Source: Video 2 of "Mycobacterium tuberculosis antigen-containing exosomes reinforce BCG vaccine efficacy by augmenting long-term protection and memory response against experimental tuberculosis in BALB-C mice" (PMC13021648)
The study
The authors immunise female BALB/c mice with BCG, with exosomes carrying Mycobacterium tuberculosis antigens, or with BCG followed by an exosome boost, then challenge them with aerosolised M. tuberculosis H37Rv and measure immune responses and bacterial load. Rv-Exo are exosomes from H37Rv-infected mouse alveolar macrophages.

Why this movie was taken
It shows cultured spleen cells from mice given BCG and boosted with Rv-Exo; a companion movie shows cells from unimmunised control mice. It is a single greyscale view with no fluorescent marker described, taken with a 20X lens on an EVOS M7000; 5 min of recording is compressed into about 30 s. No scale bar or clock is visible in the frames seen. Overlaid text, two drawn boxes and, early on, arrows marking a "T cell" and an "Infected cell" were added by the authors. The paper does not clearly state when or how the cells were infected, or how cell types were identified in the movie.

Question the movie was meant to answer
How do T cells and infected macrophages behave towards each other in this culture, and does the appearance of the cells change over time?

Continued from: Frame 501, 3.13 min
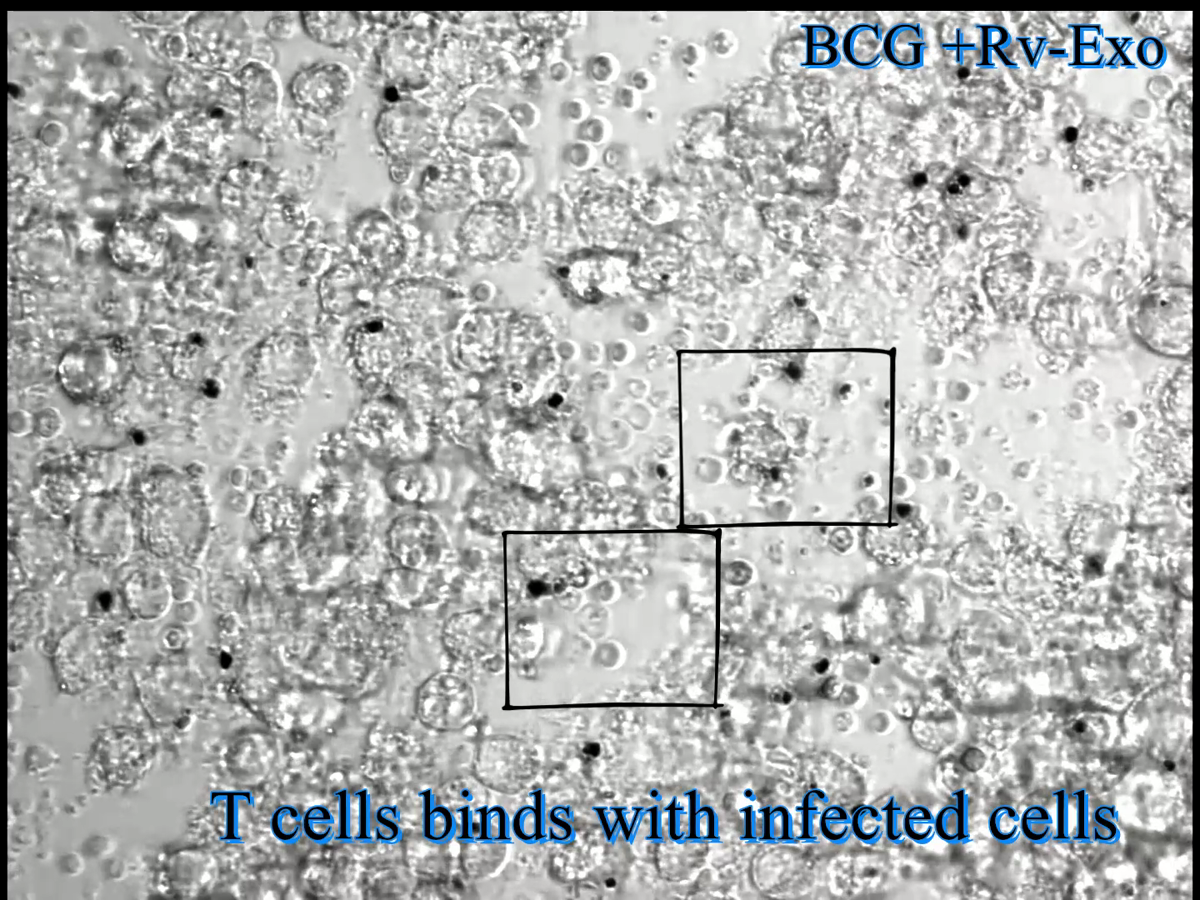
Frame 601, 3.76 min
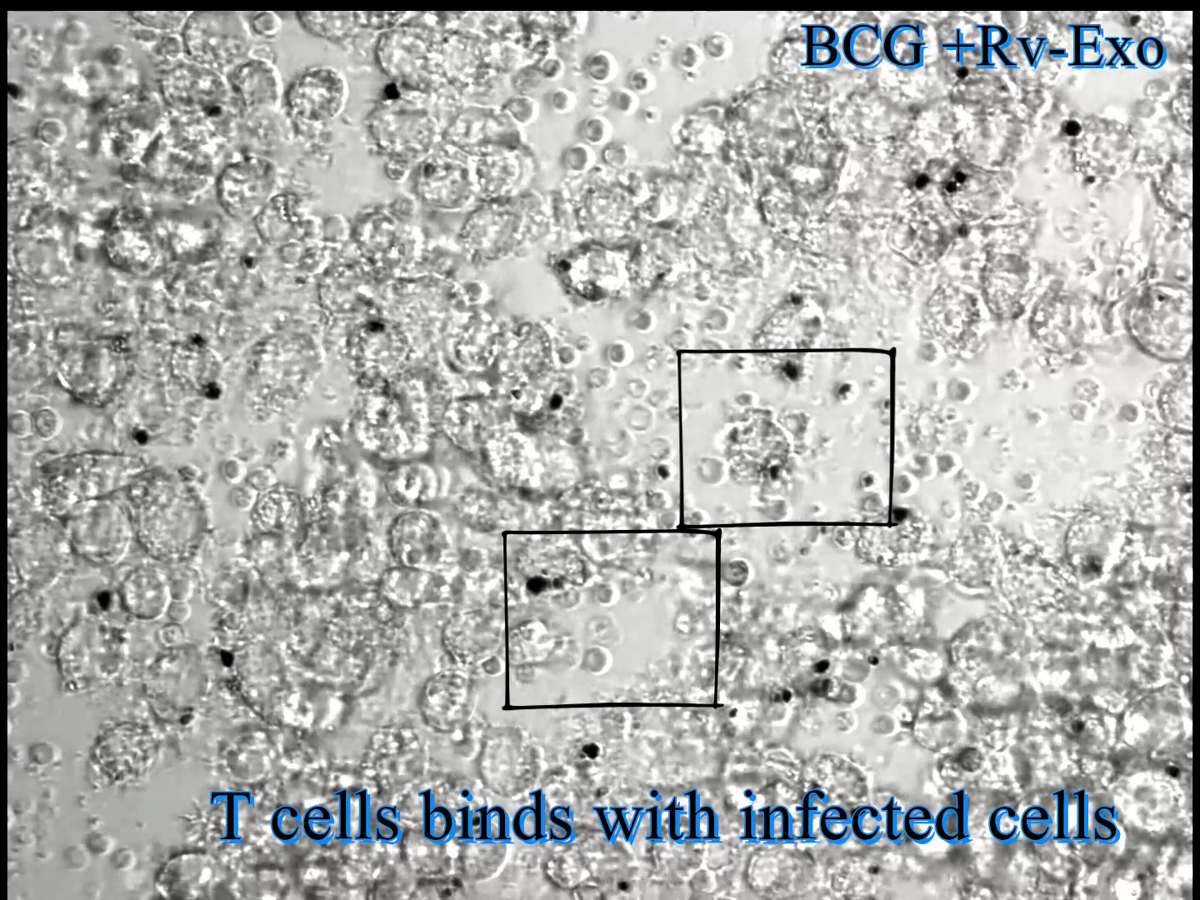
A granular cell reaches a small round neighbour, while the marked T cell still forms no visible synapse. Below the outer corner of the upper box, the large granular cell that had been advancing abuts the small, double-contoured cell at about 3.5 min. The small cell then looks smaller and less evenly round. Macrophage spreading, or sampling of a neighbour before engulfment, could do this, but simple overlap is also possible. The lymphocyte-like cell does not crawl toward the larger one.

In the lower box, the bright granular cell spreads sideways and puts out a short, thin projection late in the interval. The small round cell facing it shifts by about half its diameter toward it without polarising, and a faint, pale round body becomes visible between them. The small body on the large cell's lower edge stays attached.

Farther out in the culture, a smooth, dark-rimmed sphere near its left margin loses that rim and looks granular. Swelling followed by membrane failure could do this, but so could a change in the cell's height. The T cell remains round and almost fixed beside the infected cell, whose irregular lobes fluctuate without collapse.

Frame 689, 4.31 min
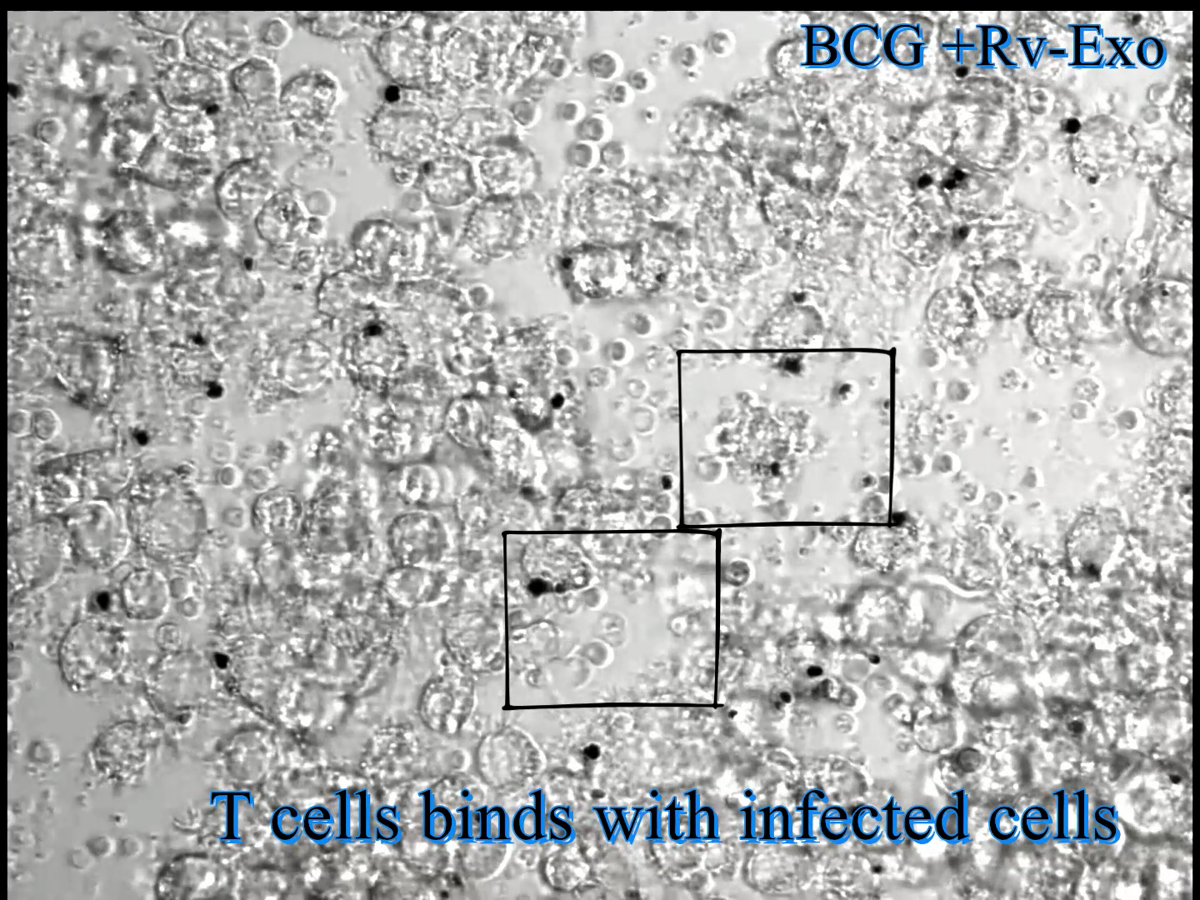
Granular cells meet small neighbours with projections and moving edges, while the marked T cell still shows no active binding. In the lower box, the large cell at the clump edge loses its bright, blurred look and regains an oval outline. A thin process from its edge now reaches the small round cell beside it. A macrophage filopodium or retraction fibre would look like this, so contact here may start from the granular cell. The pale small body lies beneath the process, and the other small body remains on the large cell's lower edge.

Below the outer corner of the upper box, the advancing granular cell stops, and the small double-contoured cell beside it loses its circular outline and looks irregular. Partial covering, early uptake or injury could explain this, as could a change in height.

The infected cell's round core breaks up into a wider rosette of granular lobes, supporting a loose cluster or a blebbing, fragmenting cell. One lobe now reaches the T cell's upper rim, from the target's side. The T cell stays round and fixed, so passive touching is possible without a synapse. To the left of the upper box, a large oval cell loses its smooth curve within about ten seconds, with no lymphocyte spreading on it first.

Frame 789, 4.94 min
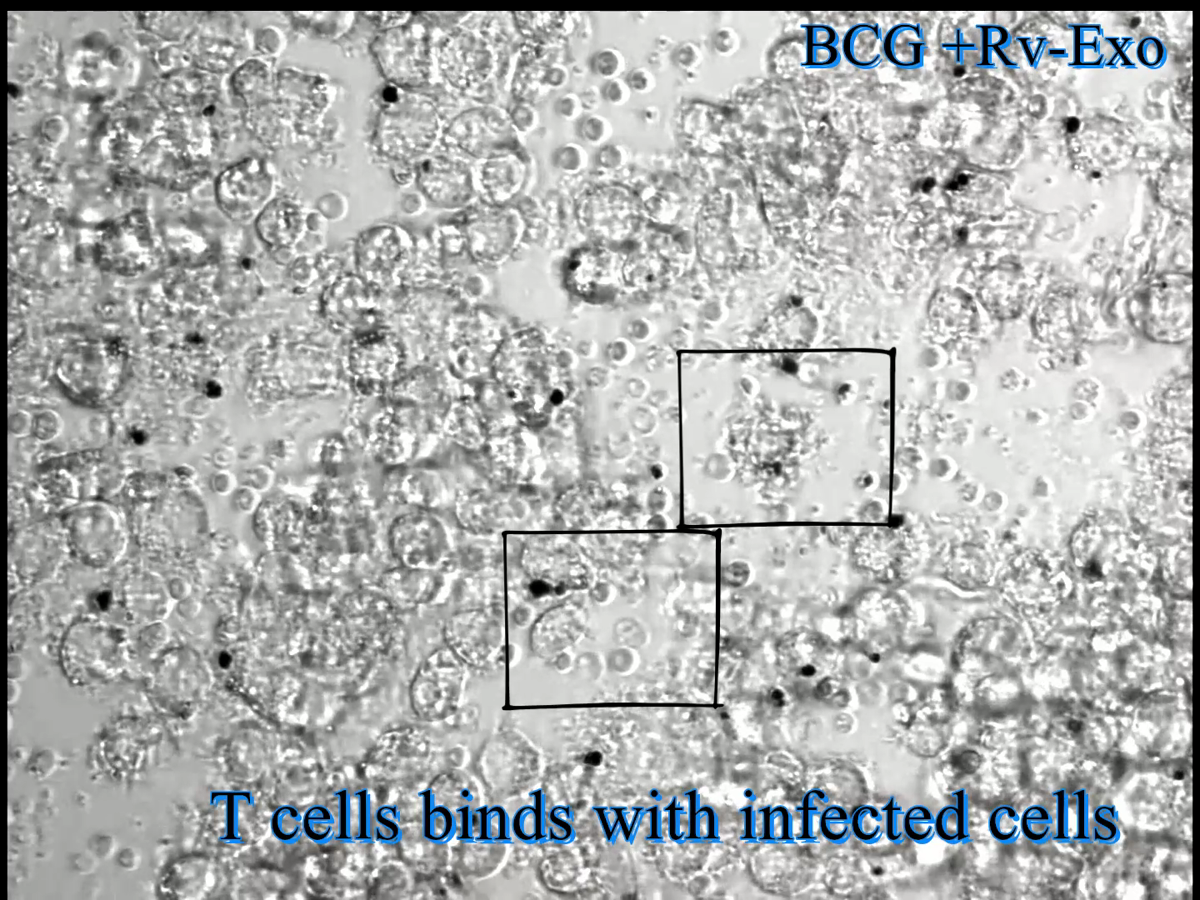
A granular cell and the small body on its edge move together late in the recording, the strongest sign of adhesion in this culture. In the lower box, the large cell sharpens into one rounded granular body and shifts inward from about 4.5 min. The small round body on its lower edge travels with it by about its own diameter and stays in contact, so it is probably attached rather than merely close. It does not flatten, and it could be a lymphocyte, a red cell or a bleb. The small cell at the tip of the thin process shifts by most of a diameter in the same direction without polarising, so a push, a tether or fluid drift explains it better than independent crawling.

The marked T cell shifts by about a quarter of its diameter toward the infected cell and now abuts its lobes. It stays round, with a short, thin projection on the side away from the target. This could be a small membrane process or stuck debris, and there is no flattened contact face. The infected cell's rosette becomes looser, and the pale cell at its lower flank fades without moving closer.

To the left of the upper box, a ragged mass becomes a large oval cell with a continuous dark border from about 4.6 min. Renewed rounding or movement into focus could do this, so a lost rim need not mean irreversible lysis.

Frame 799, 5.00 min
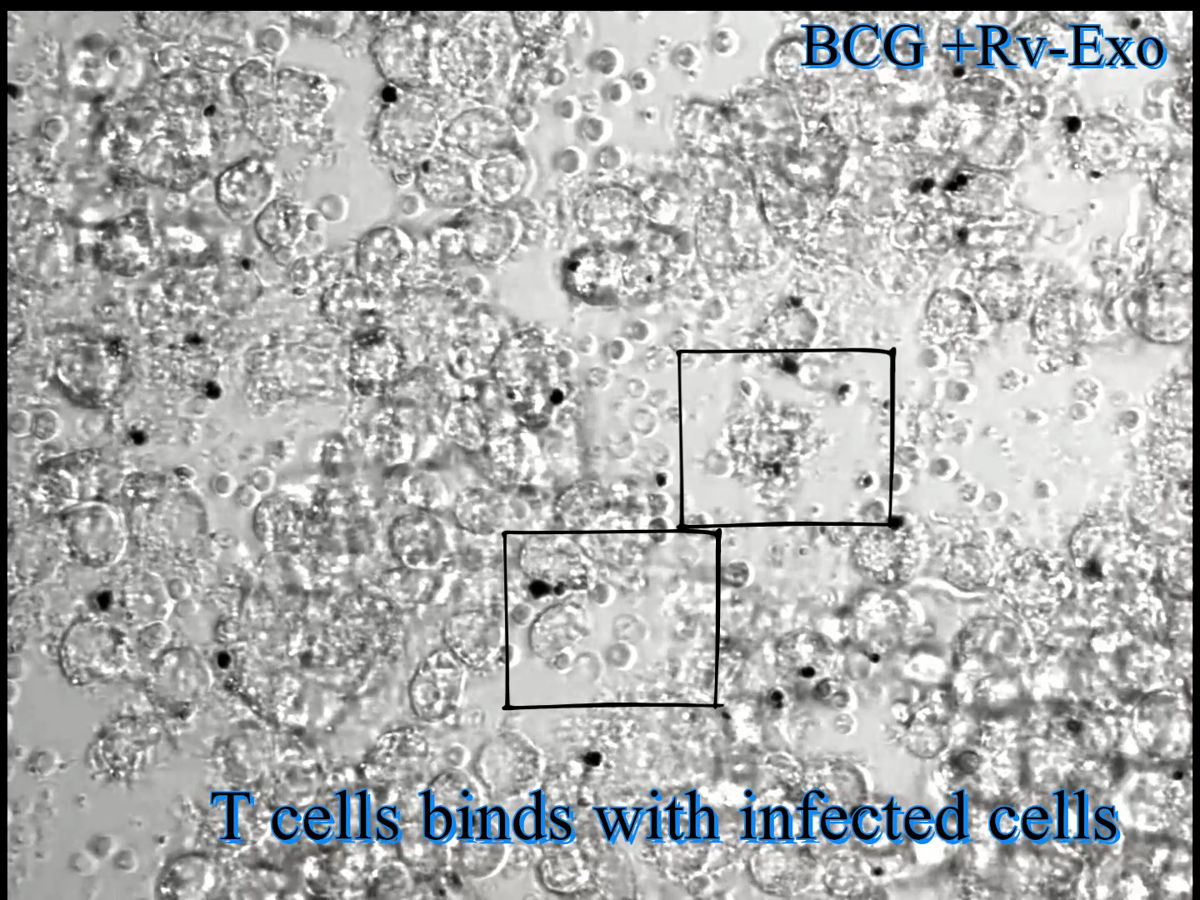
The culture did not visibly change in any lasting way over these last four seconds, too short for crawling or synapse assembly to show. The T cell still abuts the infected cluster without spreading on it, and the granular rosette shifts only slightly. The large oval cell to the left of the upper box stays distinct, so its regained outline has persisted so far. In the lower box, the small body stays on the edge of the large granular cell, while a pale small cell beside it becomes fainter without travelling, more likely through a change in height than by binding or lysis.

Over the five minutes, small lymphocyte-like cells lie close to granular cells that repeatedly change shape, but none clearly crawls toward a target or flattens into a synapse. Contact is still likely in places: one small body stayed on the same granular cell for almost the whole recording and moved with it, and elsewhere the granular cells closed the distance themselves. This fits adhesion that formed before filming or was started by the larger cells, but it does not show antigen recognition or killing. Those would need T-cell, bacterial and viability markers.

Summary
In tuberculosis immunity, T cells recognise bacterial peptides on infected macrophages, stop, form a synapse, and then activate or kill them. BCG priming with an Rv-Exo boost is meant to enlarge that T-cell pool. In this culture, the lymphocyte-like cells stayed mostly passive while the large granular cells, probably macrophages, remodelled. The marked T cell stayed round beside the infected cell, with a narrow gap, from 0.00 to about 4 min. A granular lobe reached its rim by 4.31 min, and by 4.94 min it had shifted about a quarter of its diameter to abut the target, still without flattening. The infected cell went from ragged (0.00) to compact and angular (1.35), to an irregular core with lobes (2.62), to a looser rosette (after about 4.3). In the lower box, a small round body sat on the edge of one granular cell from about 0.1 min to the end. It moved with that cell by about its own diameter between 4.5 and 4.94 min. Just below the upper box, a granular cell advanced on a small round cell from about 2.6 min and met it near 3.5 min. Elsewhere, granular cells rounded and lost or regained smooth rims, which cortical tension, injury or height changes could explain.

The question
This movie answers the question partly. Cell appearance clearly changes, in the infected cell (0.00, 1.35, 2.62 and 5.00 min) and in many others. In the companion control movie, granular cells also change outline and extend short projections, and small round cells lie beside them, so neither shape change nor closeness is specific to the vaccinated mice. Sustained contact is likely for the small body in the lower box and possible for the marked T cell after about 4.3 min. No small cell visibly crawls to a target, flattens against it or kills it. In other work, T cells stay on a stimulatory spot for hours without a stable synapse (PMC5775504), so the missing synapse does not exclude recognition. The caption's "binding" is compatible with the frames, but T-cell identity, infection and any vaccine effect cannot be judged from this unlabelled movie.

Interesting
1. A small round body stays on one granular cell from about 0.1 to 5.00 min and is carried with it. It could be an adhering T cell, another blood cell or a bleb. Confidence is high for the association and low for its identity. CD3 and membrane labels with a calcium reporter, and antigen-specific against irrelevant T cells, would test recognition.

2. Contact often begins from the granular cell: one advances on a small round cell, which then loses its round outline (2.6–4.3 min), and another reaches a small neighbour with a thin process (3.7–4.6 min). Macrophage probing or early engulfment is possible, but overlap could look alike. Confidence is moderate for the approach and low for uptake. Two-colour membrane labels with z-stacks, with and without an actin inhibitor, would test it.

3. Granular cells lose and regain smooth rims, and one clear sphere vanishes within about five seconds near 2.75 min, without visible lymphocyte attack. Swelling with membrane failure, a withdrawn bleb or vertical movement could explain it. Confidence is moderate for the loss and low for lysis. A membrane-impermeant dye with z-stacks, in both treated and control cultures, would separate these.

